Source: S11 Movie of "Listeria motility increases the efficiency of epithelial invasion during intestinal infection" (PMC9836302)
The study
The authors image Listeria and host cells in mouse and human intestine and build a computer model of bacteria, epithelial cells and phagocytes at the gut surface, to test how bacterial motility affects their interactions.

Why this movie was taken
To measure neutrophil behaviour on the epithelium in a living animal, as input for the phagocyte layer of the model. LysM-GFP reporter mice were infected with Listeria; for this kind of recording the ileum of the anaesthetised mouse was exposed, infected through the lumen and imaged from the luminal side by intravital two-photon microscopy. Neutrophils are green (GFP); the epithelium is dim red. The caption describes no marker for bacteria. One panel, a 3D rendering in a wireframe box (Imaris). Coloured lines are tracks of individual cells, with colour encoding time; they are software overlays. The time after infection is not stated for this movie. The clock runs from 0:00:00 to 0:21:48 (read as h:min:s), 53 frames, so about 25 s apart. Scale bar 20 µm.

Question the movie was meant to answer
Do neutrophils on the luminal surface of the epithelium move, and if so how fast and in what pattern?

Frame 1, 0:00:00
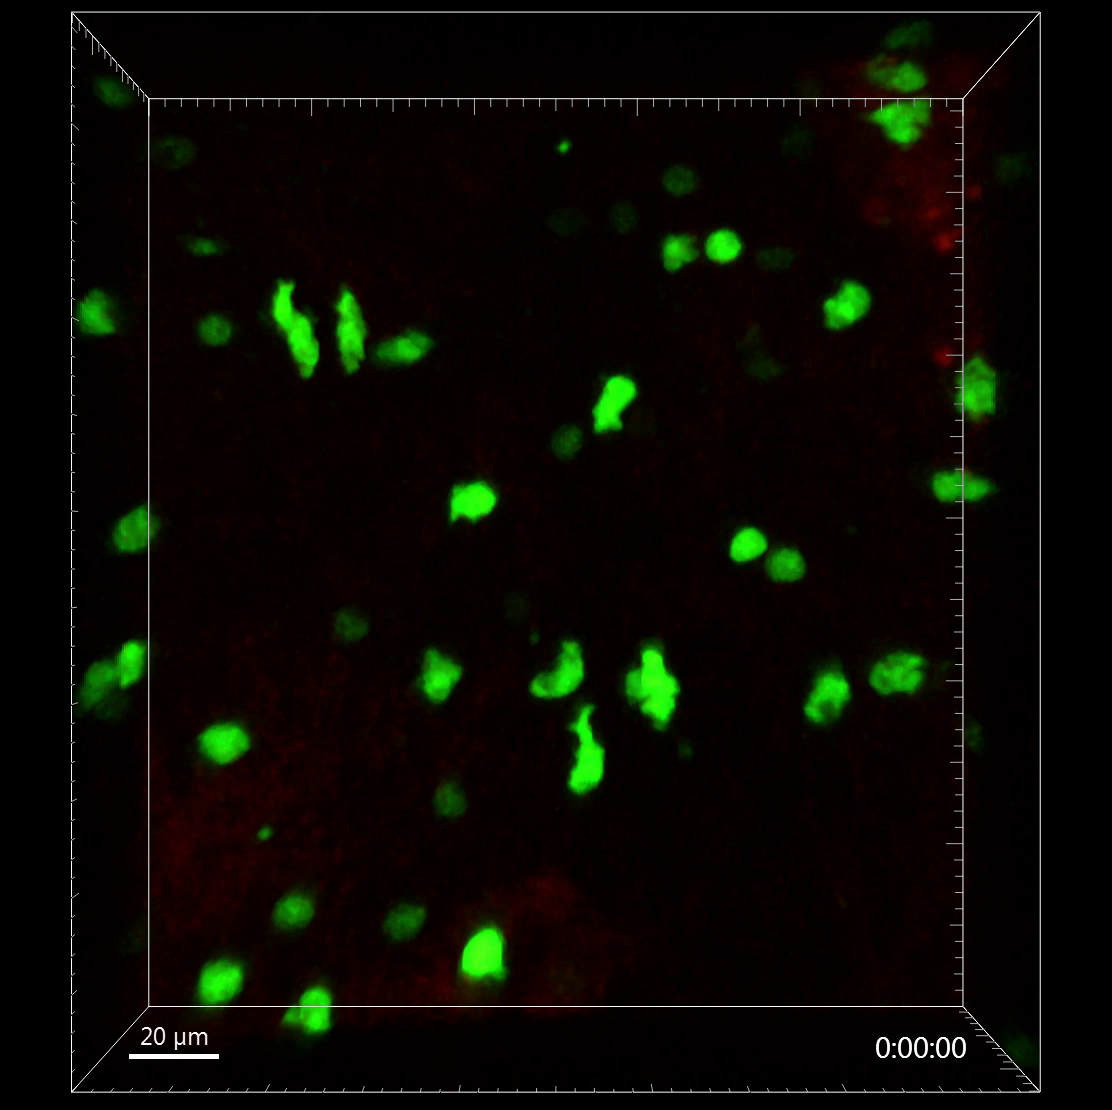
The ileal lining in this infected mouse is a single layer of epithelial cells that separates gut contents from the body. Neutrophils normally circulate in blood; in other infections and inflamed guts, epithelial and resident immune cells release chemoattractants that draw them out of vessels and across the epithelium into the lumen. Once there, they can engulf or kill bacteria such as Listeria before these invade, but how often they meet a bacterium depends partly on whether they crawl, how fast, and how straight. The recording tests that. GFP expressed from the LysM locus marks neutrophils most strongly, though monocytes and macrophages can carry it at lower levels.

Neutrophils have already been recruited in number: about forty GFP-positive cells lie scattered, mostly singly, with the epithelium only faintly visible in patches. Many are compact and about 10 µm across, while several are stretched to about 20 µm, lobed or drawn out into a narrow extension. Such shapes suggest an active actin cytoskeleton and probably crawling, whereas round cells may be resting, weakly attached or suspended. Dimmer cells may lie at another depth or express less GFP. One still frame cannot show movement, and bacteria are not marked, so contact with Listeria cannot be judged.

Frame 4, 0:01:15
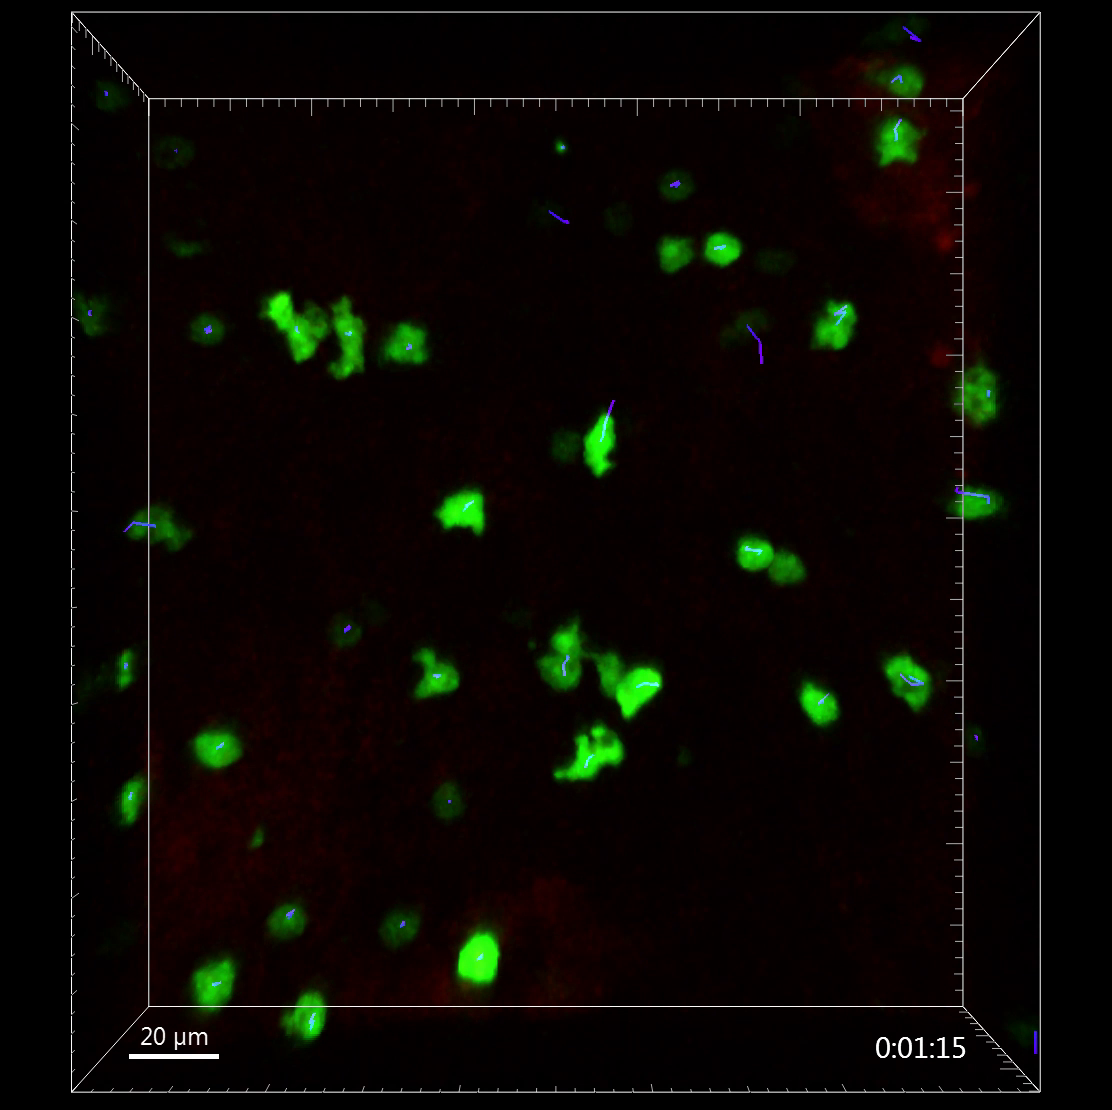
The neutrophils are not uniformly mobile: some crawl while others mainly reshape in place. The elongated cell near the centre moved about 10 µm, a body length, in 75 s (roughly 8 µm/min), keeping its heading as its outline changed. That fits amoeboid crawling, in which actin probably pushes the front forward and myosin contraction brings up the rear, as in neutrophils elsewhere. A cell at one edge stretches inward, and another enters nearby.

Just below the centre, a drawn-out neutrophil has become branched, yet its body has barely moved. It is probably extending competing protrusions, perhaps probing its surroundings without settling on a front. Round cells, including the touching pair, shift only about 2 µm; several do so in similar directions, so tissue drift may explain much of this.

The broad, lobed cell beside the branched one resolves into a bright and a dimmer body, so it was probably two overlapping neutrophils, possibly at different depths. The interval is too short to judge long-range pattern.

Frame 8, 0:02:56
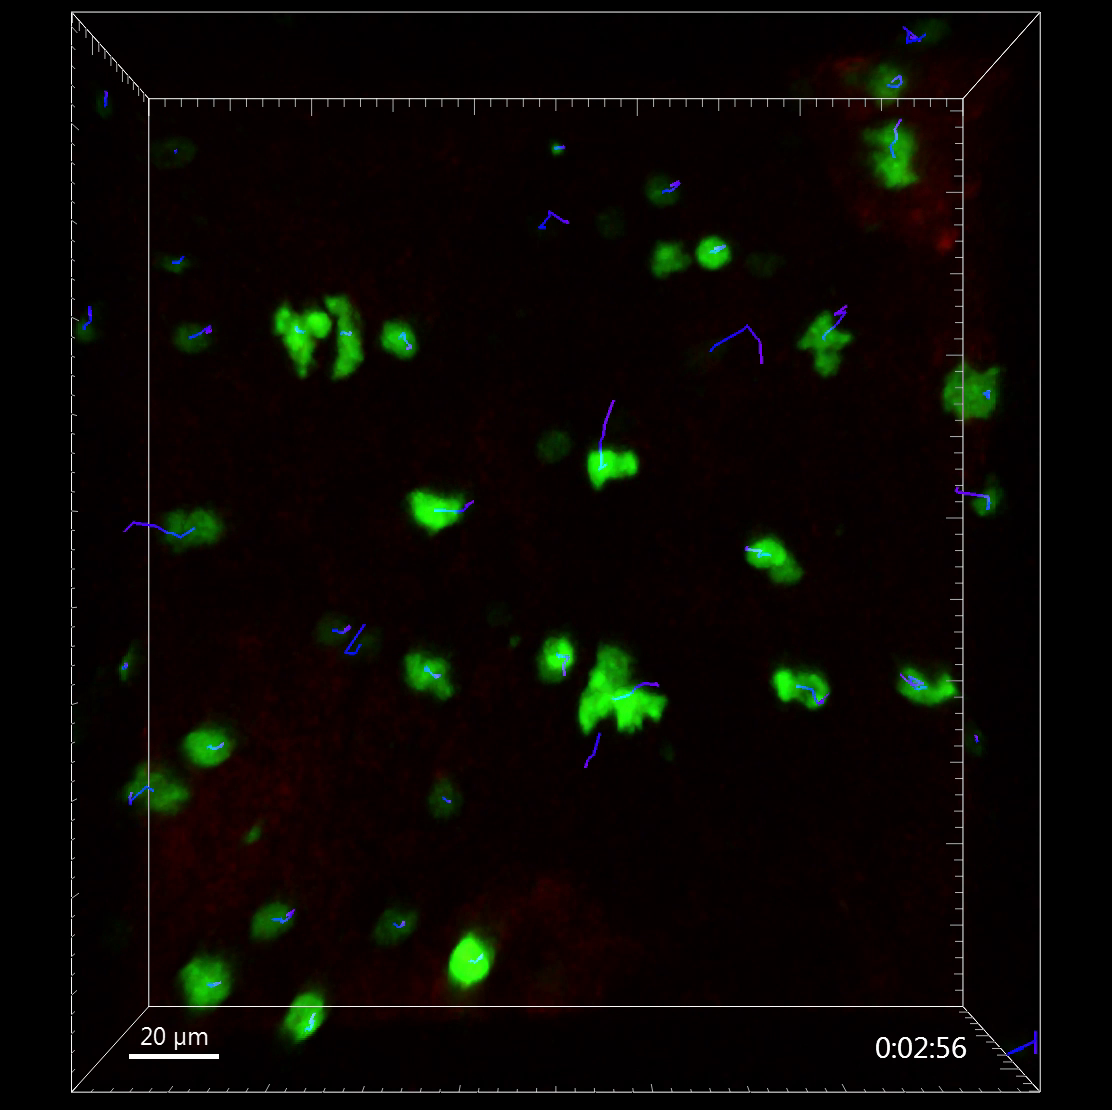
Neutrophils are alternating between short runs, stalls and turns. The branched cell below the centre has now settled on a front: it elongated toward the neighbouring pair, touched them by about 2:06 and kept pressing in, covering about 10 µm in 100 s. The three now form one mass, and its track stops there, probably because the software cannot separate the outlines. In other tissues, neutrophils attract each other with leukotriene B4, but one joining cell could equally be a chance meeting.

The central crawler advanced only about 6 µm, stalled, then pushed out a lobe roughly perpendicular to its old heading, so its front is probably being rebuilt there. A bright neutrophil nearby did the reverse, starting slowly before stretching and moving about 5 µm, mostly in the last 50 s.

Many scattered round cells shifted 2–3 µm the same way, strengthening the case for tissue drift. The brighter cell of the touching pair moved against it, toward its partner, so it is probably crawling.

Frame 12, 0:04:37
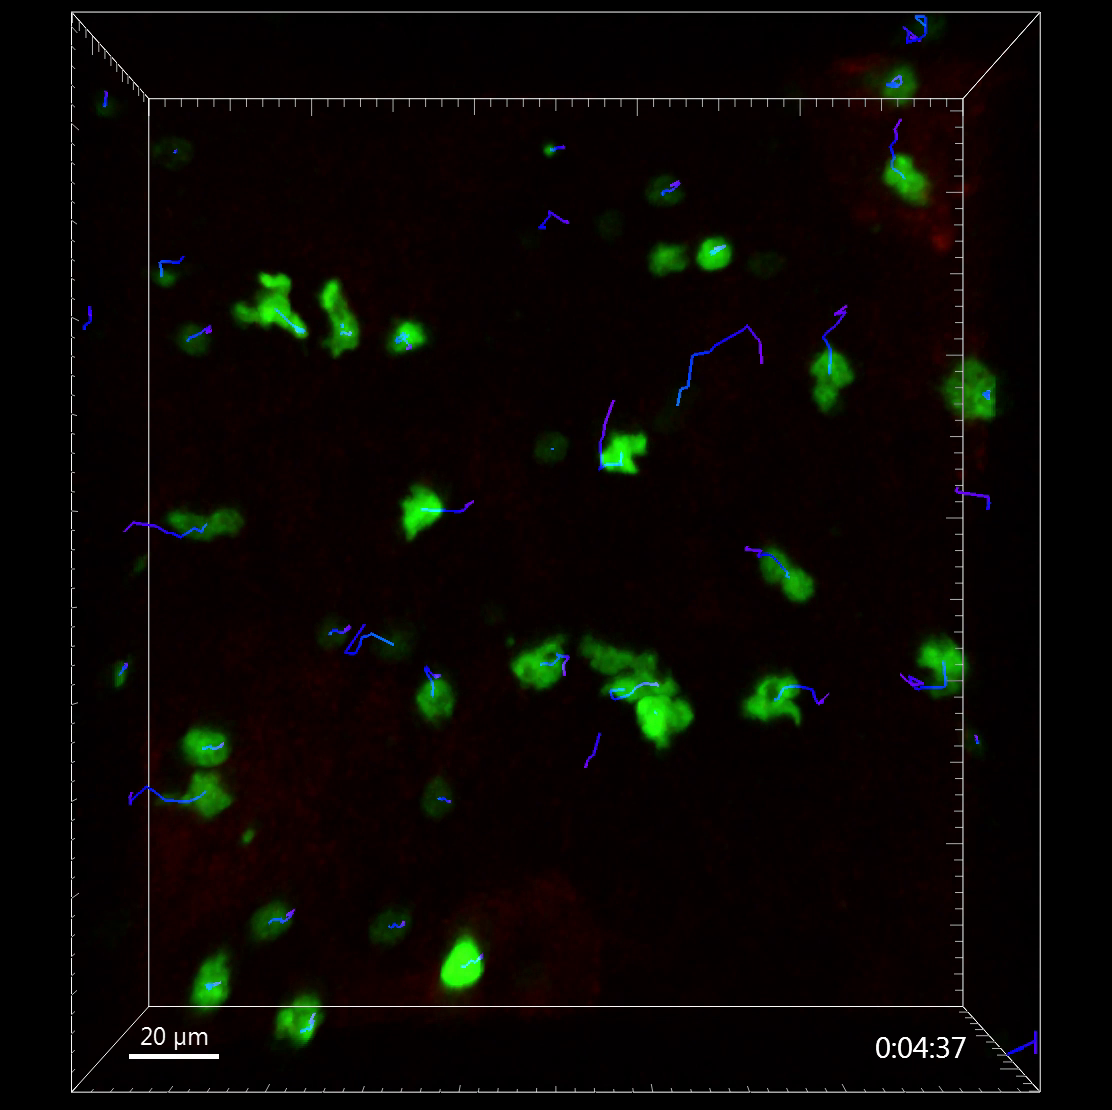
Polarity in these neutrophils is short-lived. The central crawler extended its sideways lobe for about 50 s, then shortened and pushed out another at an angle, gaining only about 3 µm, so that lobe never became a lasting front. By contrast, a neutrophil near the visible epithelium at the lower left stretched and crawled about 11 µm (roughly 7 µm/min), drawing out a thin rear that probably detaches last. A very dim neutrophil crawled about 14 µm toward the central crawler and nearly touches it. Nearly motionless round cells show that drift cannot explain this.

In the touching pair, the brighter cell probably slid about 9 µm past its partner between 2:56 and 3:21, dimming as if it changed depth; a swap in brightness between two still cells would look similar.

The joined mass loosened: its brightest part shifted outward while dimmer parts stretched behind, and the neutrophil beside it edged away. This weakens the case for attraction. Another neutrophil curled into a ring around a gap about 3 µm wide, then opened into a hook. Curved protrusions meeting and parting would look the same as wrapping an object, so uptake of Listeria cannot be inferred.

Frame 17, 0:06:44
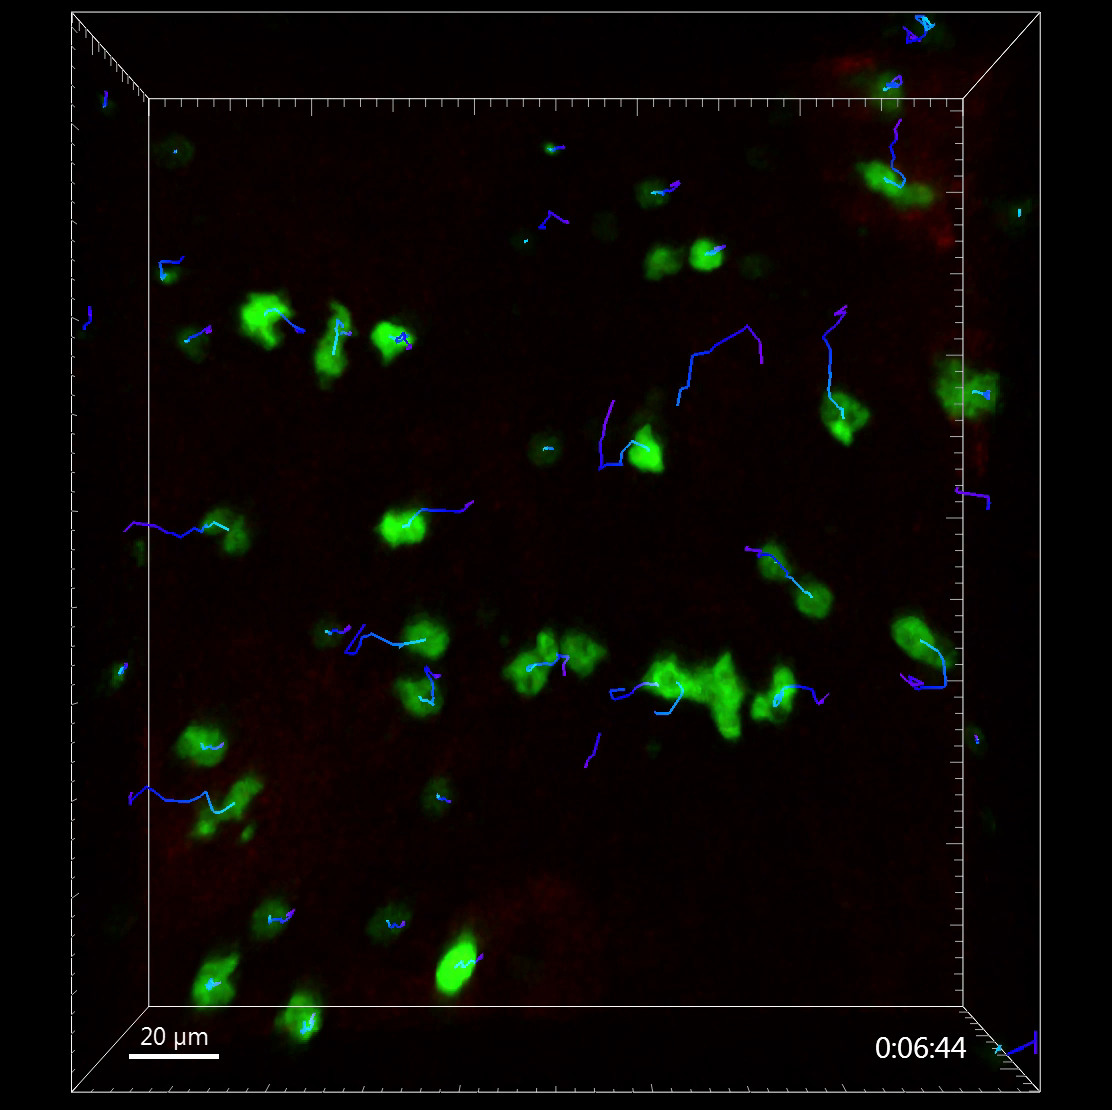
The neutrophils' contacts are turning over, and no stable cluster is forming. The joined mass stretched and by 5:28 had shed its dimmer member, which shortened toward the neighbour that had edged away and now lies against it. The brighter part moved the other way, about 13 µm, toward the neutrophil that had formed the hook. Such partner exchange weakens the case for attraction into a swarm further; transient adhesion or crowding would suffice. The touching pair on the right also separated: the cell that had slid past its partner moved on about 5 µm, while the partner stayed in place.

The very dim neutrophil reached the central crawler by about 5:02 and now overlaps its flank. The crawler turned again soon afterwards, but it had been turning before, so contact need not be the cause. The hooked neutrophil lost its open gap and became elongated, with no sustained pocket to support engulfment.

Left of the mass, a faint neutrophil brightened as it travelled about 7 µm. Two minutes is too short for much new GFP, so it probably crawled into better-imaged depth. A neutrophil at upper right kept its heading for about 10 µm (roughly 5 µm/min), while the round cells near the lower edge stayed put.

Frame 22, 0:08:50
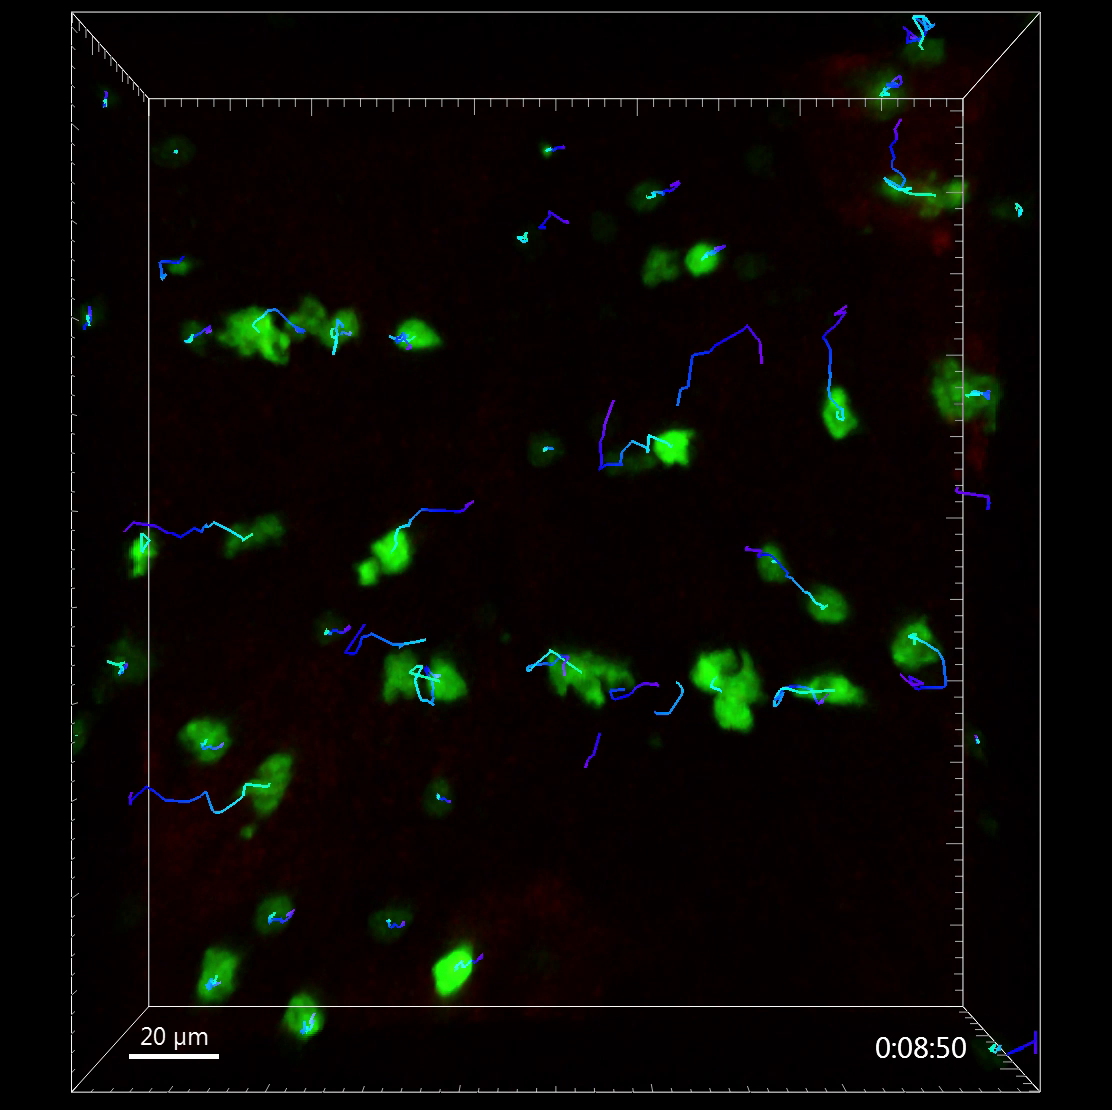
Neutrophils are pairing at several separate places while others leave, so contacts still turn over instead of building toward one focus, as in the swarms described in wounded mouse colon (PMC9802210). The faint neutrophil that had brightened closed on the cell below it by about 7:09, and the two became one lobed mass. The joined mass's brighter part pressed into its neighbour, while the next neutrophil along stretched and crawled away about 11 µm (roughly 5 µm/min). A curved notch has opened in that pair, but uptake and overlapping protrusions cannot be told apart.

The lower-left crawler covered about 10 µm and pulled in most of its rear. It passed close by a small GFP-positive speck that has been there since the start and did not move; the speck is too small for a whole cell in focus and may be debris or part of a deeper cell.

The central crawler has held one heading for about 6 µm, its steadiest run since its first. The dim neutrophil that had met it has slipped behind and now trails from its rear. Another bright neutrophil turned, pushing a lobe ahead through a narrow waist. The straight runner at upper right has stalled, supporting alternation between runs and pauses.

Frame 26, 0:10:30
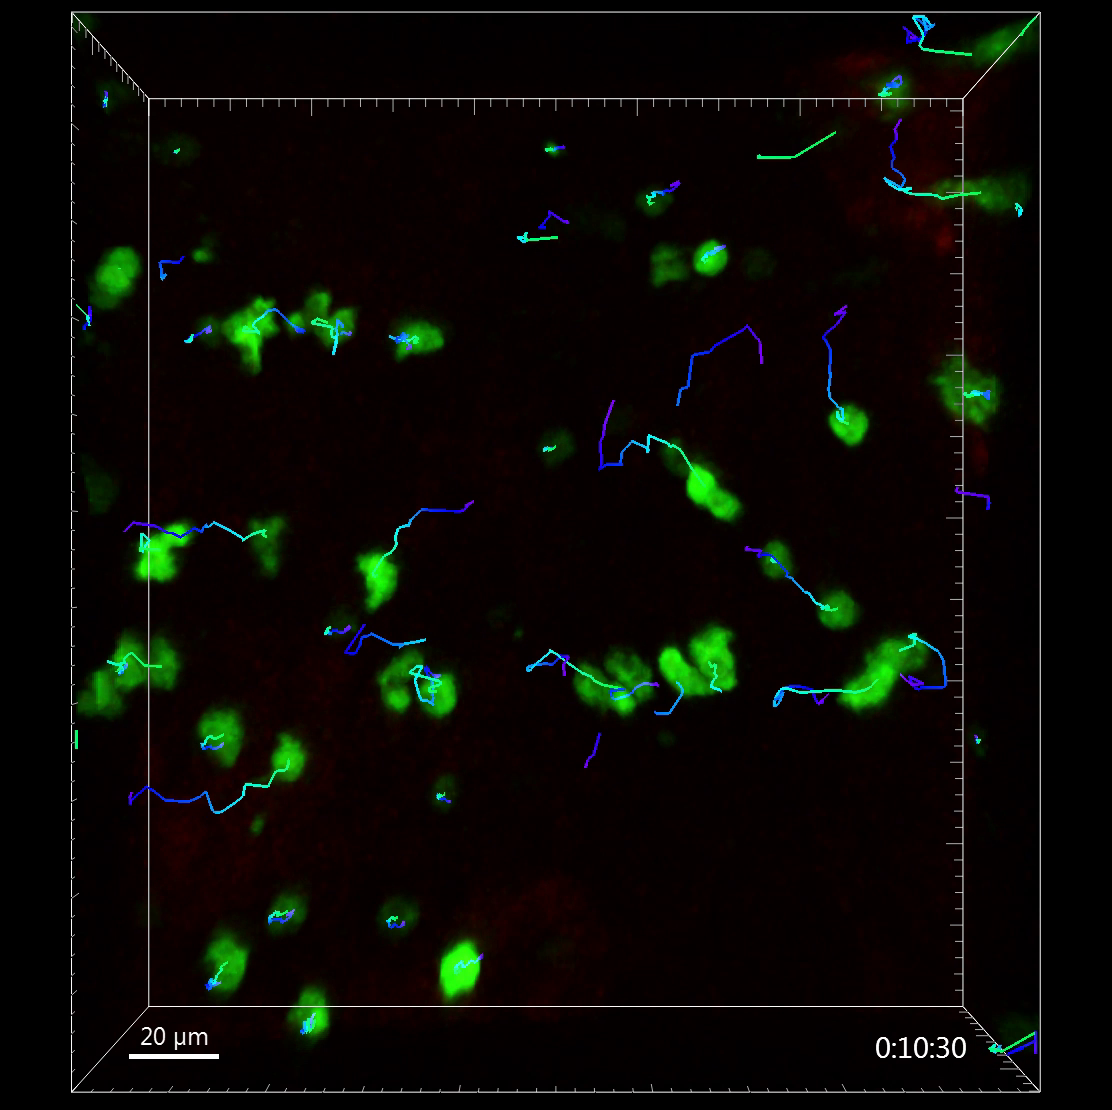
Neutrophils that were stalled and those that were running have partly swapped roles, which suggests one population switching states. The central crawler polarized strongly, turned, and travelled about 13 µm (roughly 8 µm/min), ending stretched with a narrow waist. That suggests a new front drawing the body after it. The dim neutrophil shortened and followed close against its rear, so a contact can also persist for a time while both cells move. The two early straight runners on the right have rounded and nearly stopped. Cells near the lower edge show only the shared 1–3 µm drift.

Contacts keep turning over. The notched pair reshaped repeatedly into two bodies divided by a cleft, favouring overlapping protrusions over engulfment. The cell that left them met its right-hand neighbour by about 9:40, as that neighbour stretched toward it. The pair below and left of centre, formed around 7:09, also pulled apart partly.

Several neutrophils entered or spread inward at the left edge, while one beside the upper-right epithelium stretched beyond 20 µm and advanced. Two long track steps near the top follow no clear cell, so they are weak evidence of fast migration.

